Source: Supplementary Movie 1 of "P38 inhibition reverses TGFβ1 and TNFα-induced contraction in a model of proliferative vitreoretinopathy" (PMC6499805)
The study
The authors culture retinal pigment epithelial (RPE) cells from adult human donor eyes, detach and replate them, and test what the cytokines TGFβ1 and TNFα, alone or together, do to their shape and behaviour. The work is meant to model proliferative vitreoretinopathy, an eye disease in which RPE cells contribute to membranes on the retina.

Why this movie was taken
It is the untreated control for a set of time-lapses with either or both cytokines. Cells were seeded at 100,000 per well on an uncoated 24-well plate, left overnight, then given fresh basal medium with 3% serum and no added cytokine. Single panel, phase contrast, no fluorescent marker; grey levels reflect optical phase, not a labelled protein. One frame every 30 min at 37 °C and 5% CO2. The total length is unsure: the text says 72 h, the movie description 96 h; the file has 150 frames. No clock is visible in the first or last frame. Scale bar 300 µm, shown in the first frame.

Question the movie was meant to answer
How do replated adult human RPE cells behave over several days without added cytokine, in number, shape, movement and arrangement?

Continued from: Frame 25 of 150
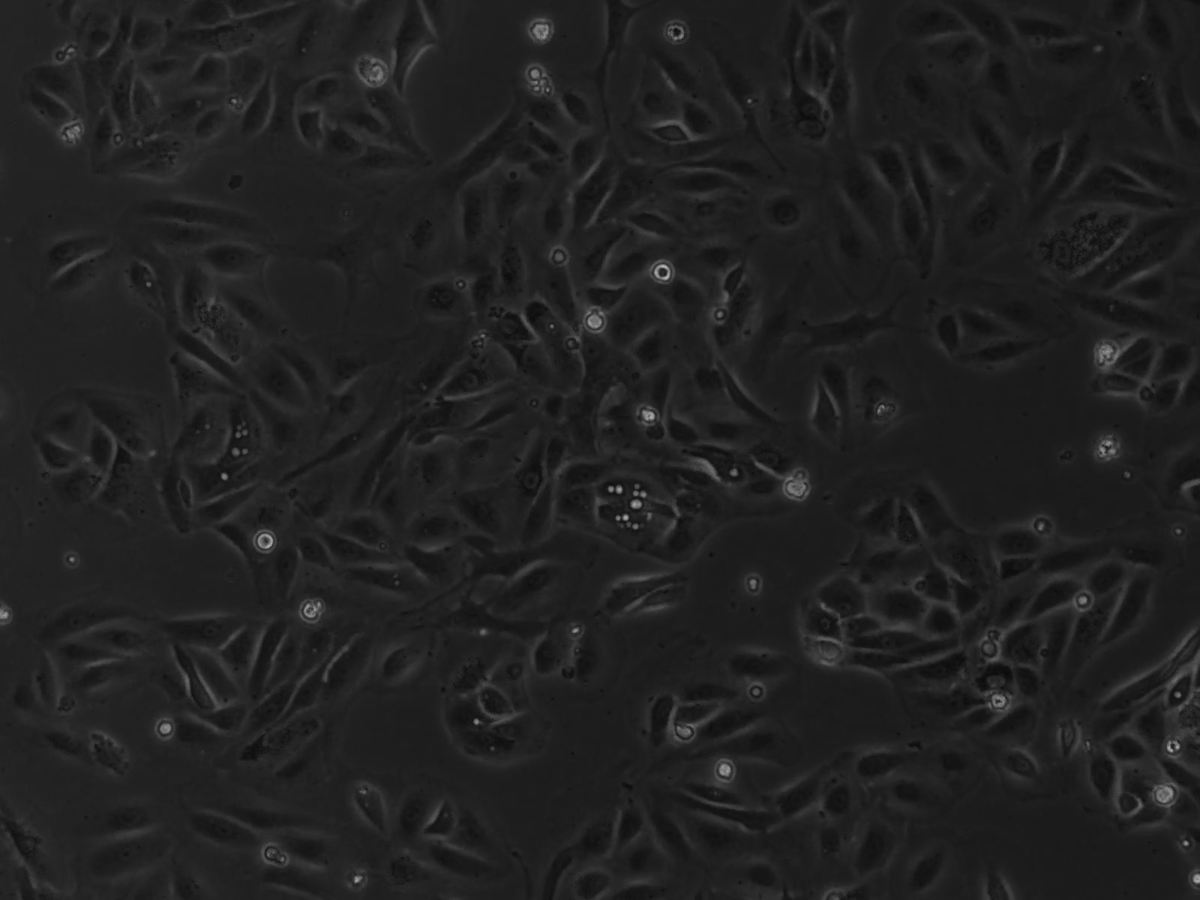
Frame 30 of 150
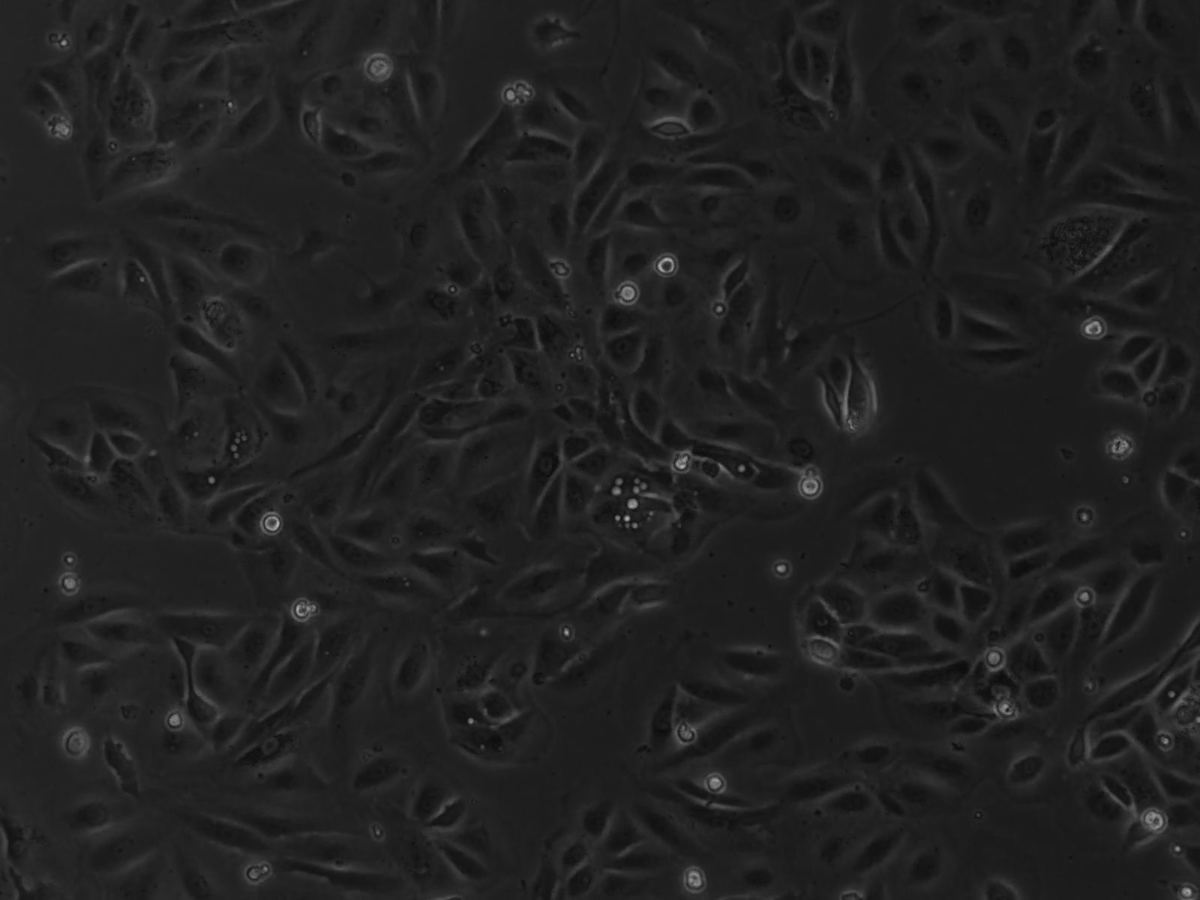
Several cells divide in these two and a half hours, and division is not confined to any one arrangement. The left star-shaped cell thins, rounds into a sphere, and half an hour later is replaced by two small spiky cells that then move apart, so mitosis with daughters resuming separate crawling shapes is the best reading. Below the compact island, a flat cell gives way to two refractile bodies joined by a narrow neck, which flatten within about an hour, as expected for cytokinesis and respreading. A bright, lobed body at upper right flattens similarly, and two compact cells later lie there.

The granular sphere at upper left remains single, so prolonged rounding or lost attachment is now likelier than normal mitosis. In the gap, one of the two sister cells slides back against the other, drawing out a long, fine process behind it, which suggests migration with slow tail release. At the gap edge, a cell beside a spindle thickens and brightens in the last half hour, with a clump of refractile material already lying on it; contraction, detachment and mitotic entry all remain possible.

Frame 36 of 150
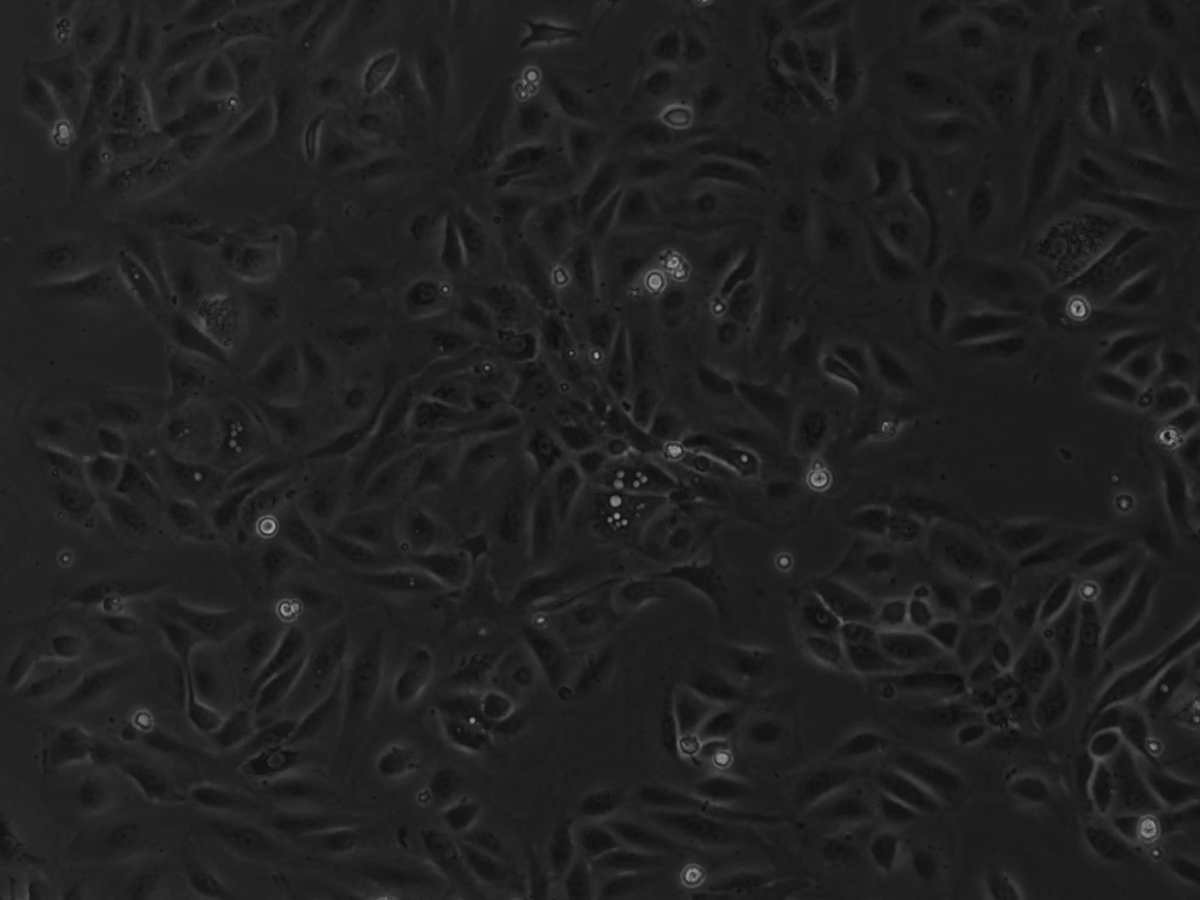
The RPE cells keep dividing without added cytokine, inside the compact island as well as at free edges. The cell that had thickened at the gap edge becomes, within half an hour, two cells meeting at a bright border, which then flatten and move apart. The refractile clump on the lower daughter was there before division, so it is attached debris or ingested material rather than a sign of a damaged daughter. At lower left, a bright, lens-shaped body flattens within half an hour and leaves an extra cell. At the top, two more bright two-lobed bodies appear and resolve into flat cells. In the island, two small cells with a bright border between them replace one larger polygon in the last half hour, suggesting division without leaving the sheet.

The island's thick marginal cell flattens again, and a sphere above its lower cells loses its refractility; it may have attached, or neighbours may have engulfed it.

The granular sphere at upper left becomes a single lens-shaped cell, so its loss of attachment was partial and reversible. The long process trailing into the gap fades, consistent with tail release. With new cells and spreading margins, bare plastic is now well under half its starting area.

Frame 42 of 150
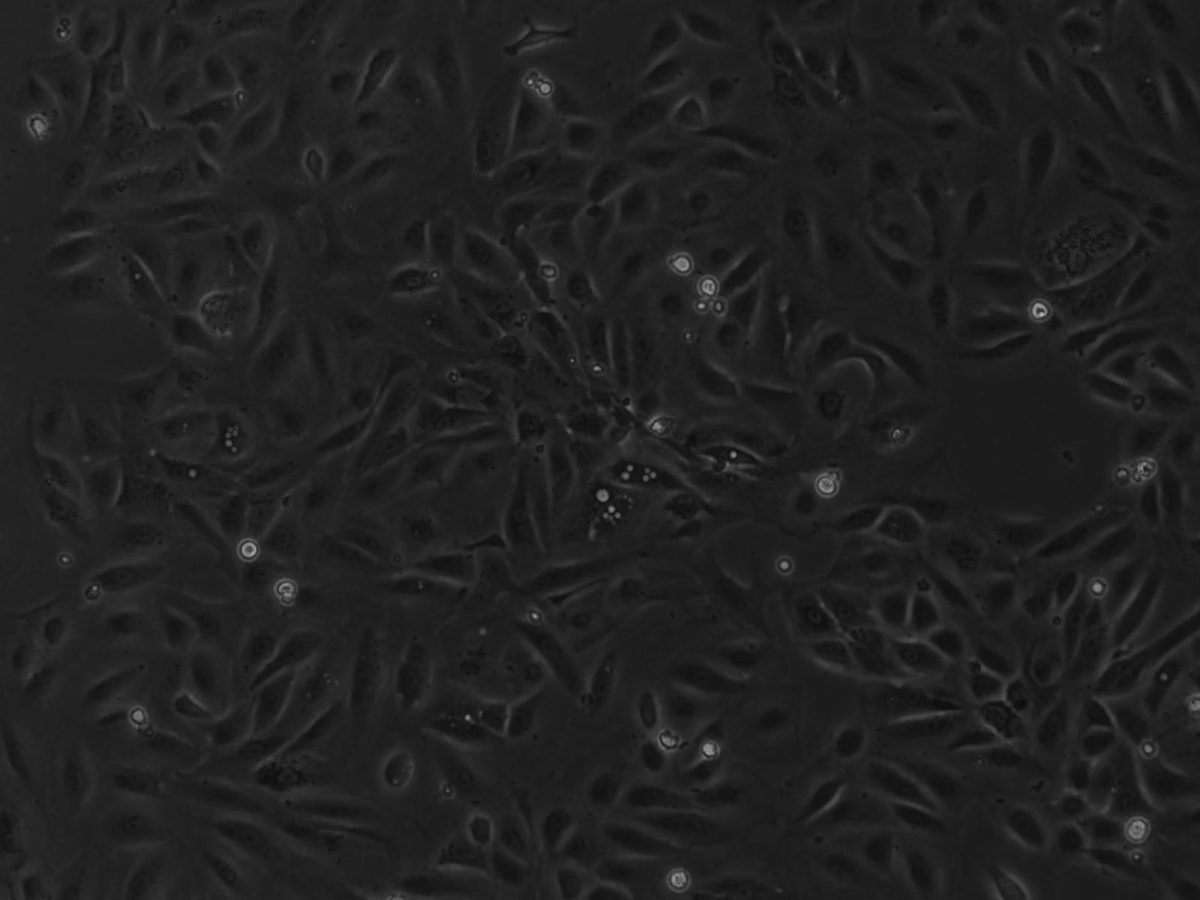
The RPE cells are adding daughters to both tight and loose groups without cytokine. In the compact island, the two small cells flatten into angular neighbours sharing a straight, bright border for three hours, so division inside the sheet now looks firm; the daughters were fitted in without breaking its cohesion. At lower right, two bright bodies appear beside a persistent sphere, then flatten within half an hour, leaving small dark cells, probably another division. At upper left, a flat cell likewise contracts with bright edges and is replaced by two.

Rounding alone still does not mean mitosis. An oval, bright-rimmed cell at the top of the central group stays rounded for about two hours, then becomes a single triangular cell. The upper-left lens-shaped cell also respreads into a dark spindle.

At the gap edge, the spindle cells bend into an arch around a broad, flat cell, probably as its lamella expands and they slide along it. The large right-hand gap shrinks only slightly, by roughly a sixth in three hours, so spreading and division have not yet produced coordinated closure there.

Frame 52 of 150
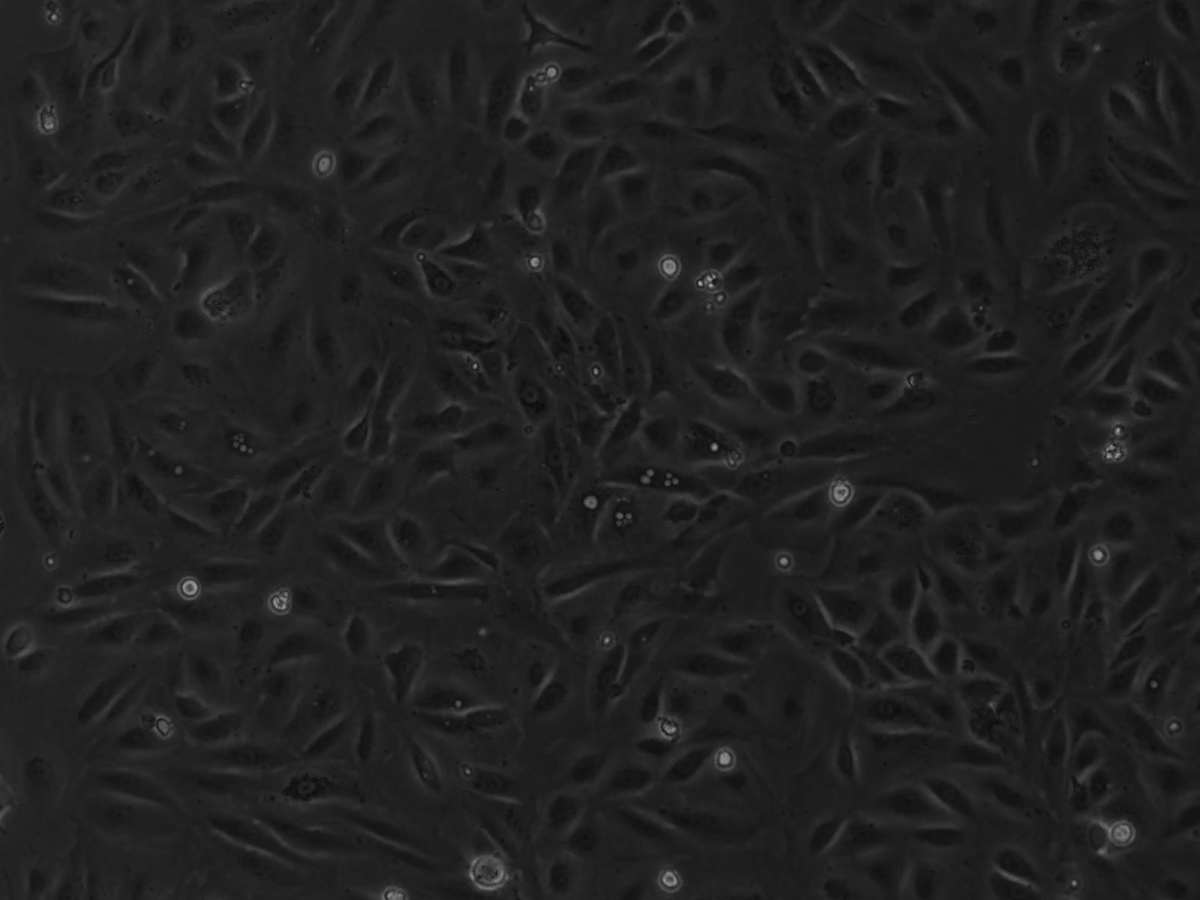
The RPE cells now narrow the large right-hand gap quickly, cutting its area by more than half in five hours. Long, flat cells extend from its left side with their axes pointing across the bare plastic, and the lower margin also creeps in. They advance as uneven fingers rather than one smooth front, so closure is probably driven by crawling into free space, with crowding helping. Division goes on behind the edge: near the top of the central group, a flat cell pulls in its sides, and half an hour later two bright-edged cells meet where it lay. The small gap at the left margin also fills with thin lamellae and elongated cells.

The arch at the gap edge breaks up as its spindle cells slide into new positions. The compact island stays joined, but several polygons lengthen into diamonds, so cohesion does not fix shape.

A sphere at the gap's upper edge persists for over three hours, then is gone within half an hour, leaving small dark bodies beside a compact cell that already lay under it. Fragmentation, uptake and floating away are all possible. Elsewhere, the bright-rimmed oval cell at upper left and a granular cell at the bottom round into spheres late, from mitosis or lost attachment.

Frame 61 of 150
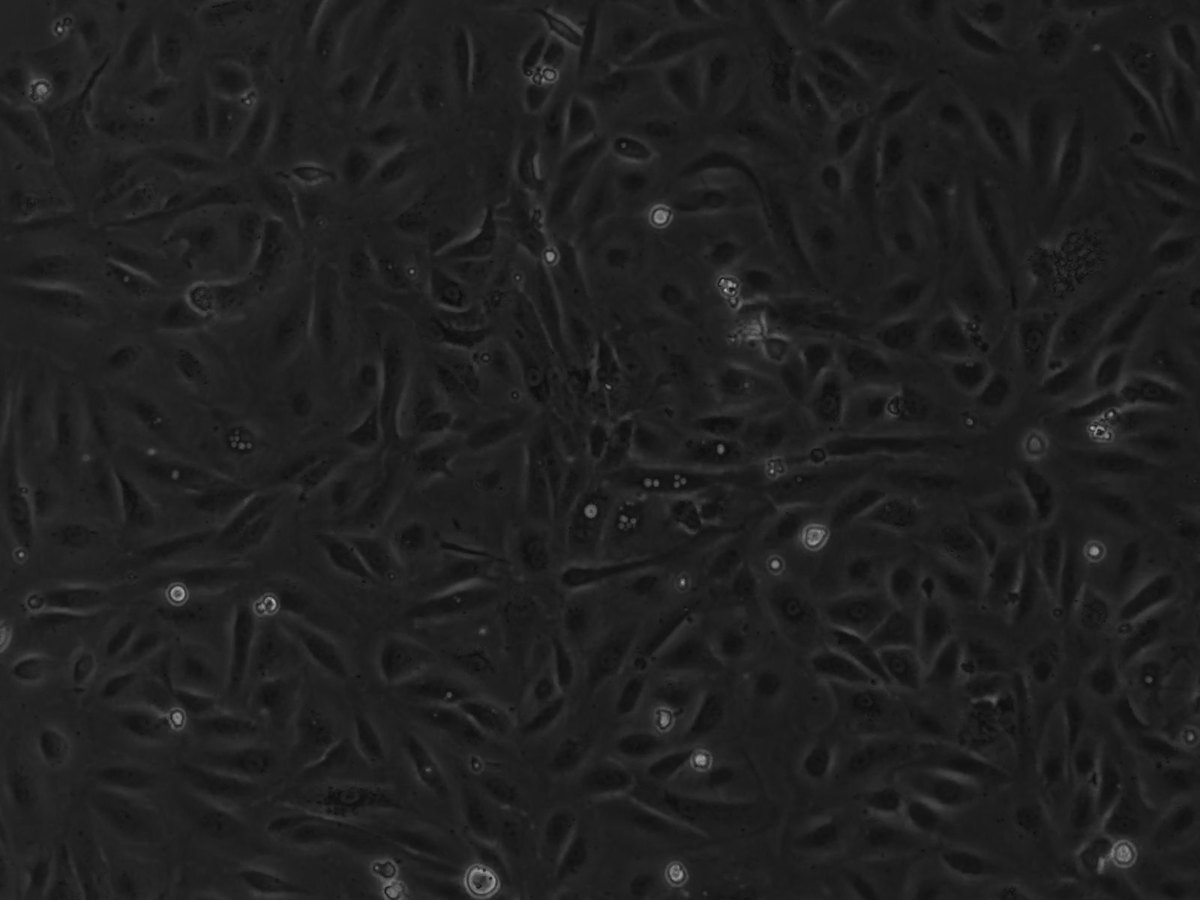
The RPE cells have nearly closed the large right-hand gap over these four and a half hours, from both sides. Long cells continue across from the left, and from about 1.5 h a thin cell lies along the right margin. Crawling into free space still explains this best. Division adds cells meanwhile: near the top of the central group, two bright lobes joined by a waist appear early and flatten into neighbours.

That right-margin cell then thickens into a spindle, becomes lens-shaped and ends as a sphere. It takes over two hours to round, whereas cells that left daughters earlier rounded within about half an hour, so partial loss of attachment is at least as likely as mitotic entry.

The bright-rimmed oval cell at upper left re-elongates as one lens-shaped cell with fine tips, favouring reversible rounding. The large sphere at the bottom stays round throughout, too long for normal mitosis. Beside the long-lived granular cluster above the gap, a broad, flat cell pulls in during the last hour into angular, bright-edged pieces, one compact and one ragged; mitotic contraction and collapse both remain possible. The compact island keeps many shared borders.

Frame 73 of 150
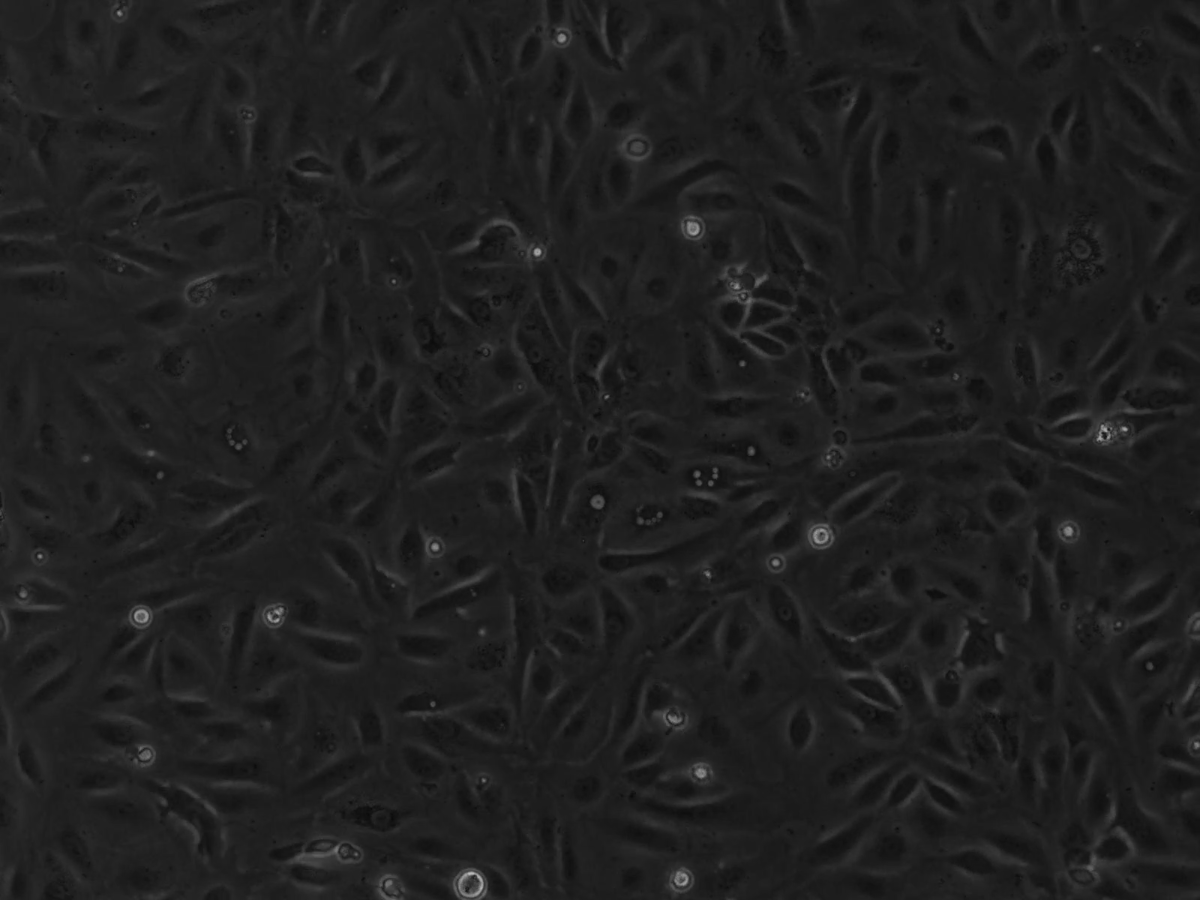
The RPE cells now form a nearly continuous layer, and remodelling has shifted from filling bare plastic to packing and rearranging. Flat and elongated cells occupy most of the former right-hand gap, with their local alignment still mixed, as expected of crawling cells meeting from several directions.

Contact has not stopped division. The ragged patch beside the granular cluster was probably not a death: it becomes one sphere, then half an hour later two compact cells, and over six hours the site becomes a tight cluster with bright shared borders. At lower left and at upper right, other cells turn within half an hour into bright-edged pairs that flatten apart.

The right-margin sphere did not divide. It becomes oval within 1.5 h and then one narrow, flat cell, so its rounding was reversible. The bottom sphere stays round. At the top of the central group, an oval cell rounds over several hours, slower than typical mitotic entry.

In the last hour, a cell in the compact island and another at lower left become dark and jagged; simple contraction or the retraction before mitosis could look like this. In the granule-packed cell, granules ring a rounded, clear centre, probably its nucleus.

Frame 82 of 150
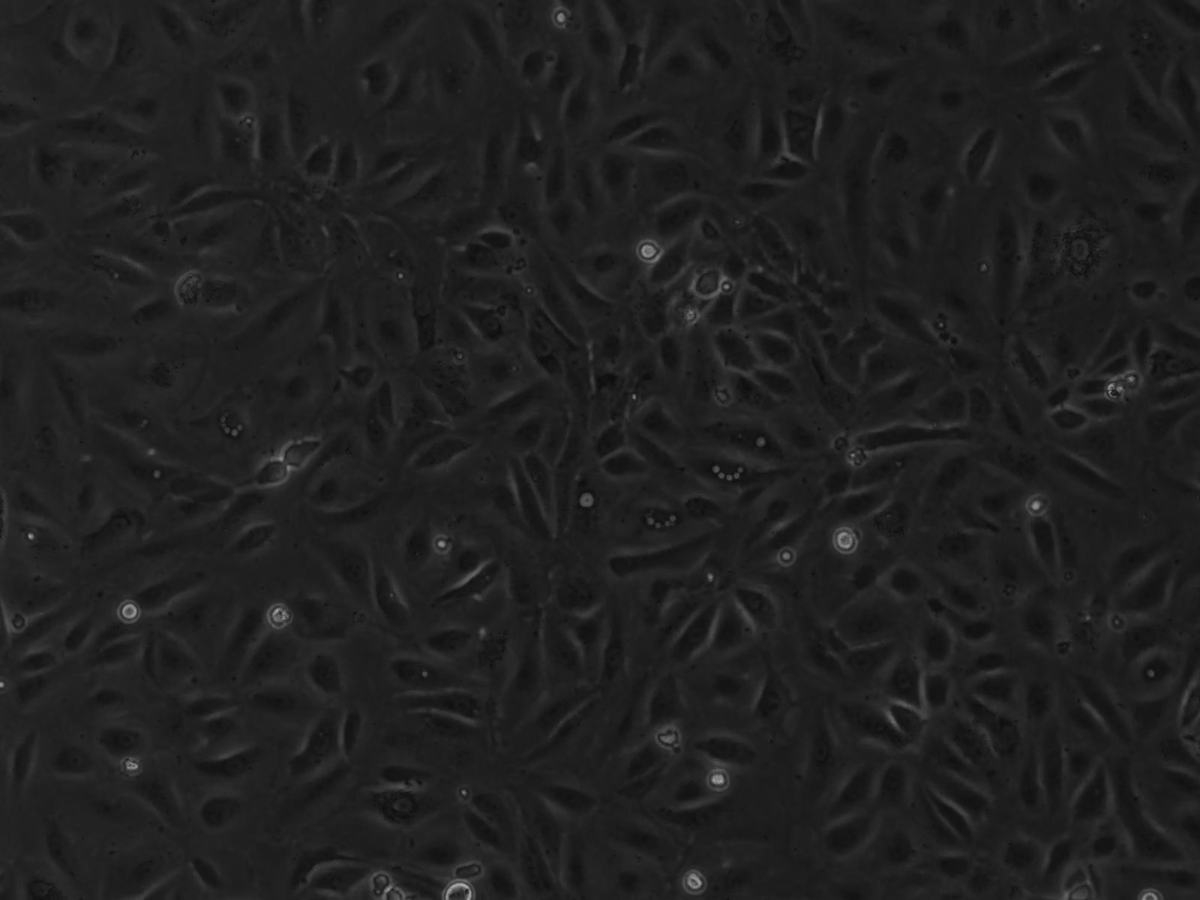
The RPE layer stays nearly continuous, and its cells keep dividing and trading space within it, so contact has not fully arrested the cycle. Both jagged dark cells turn out to have been dividing: half an hour later each is replaced by two bodies, which flatten into two cells, stacked with a bright border in the compact island and drawn apart at lower left. In a filled sheet, a dividing cell thus seems to pull in sharply from its neighbours first. Left of the central group, a stretched, dark cell becomes two bright lobes joined by a narrow waist in the last half hour, as in cytokinesis.

Beside the bright debris at the right, a lens-shaped cell shortens into a small refractile body and then returns to a lens, with no added neighbour, so that rounding was reversible. The slowly rounded cell at the top of the central group also becomes oval again within about 1.5 h and ends as a single angular cell.

The tight cluster loosens: its polygons broaden and push outward while keeping bright borders, as daughters would when respreading without losing adhesion. Another dark, contracted cell appears near the top. The bottom sphere remains round.

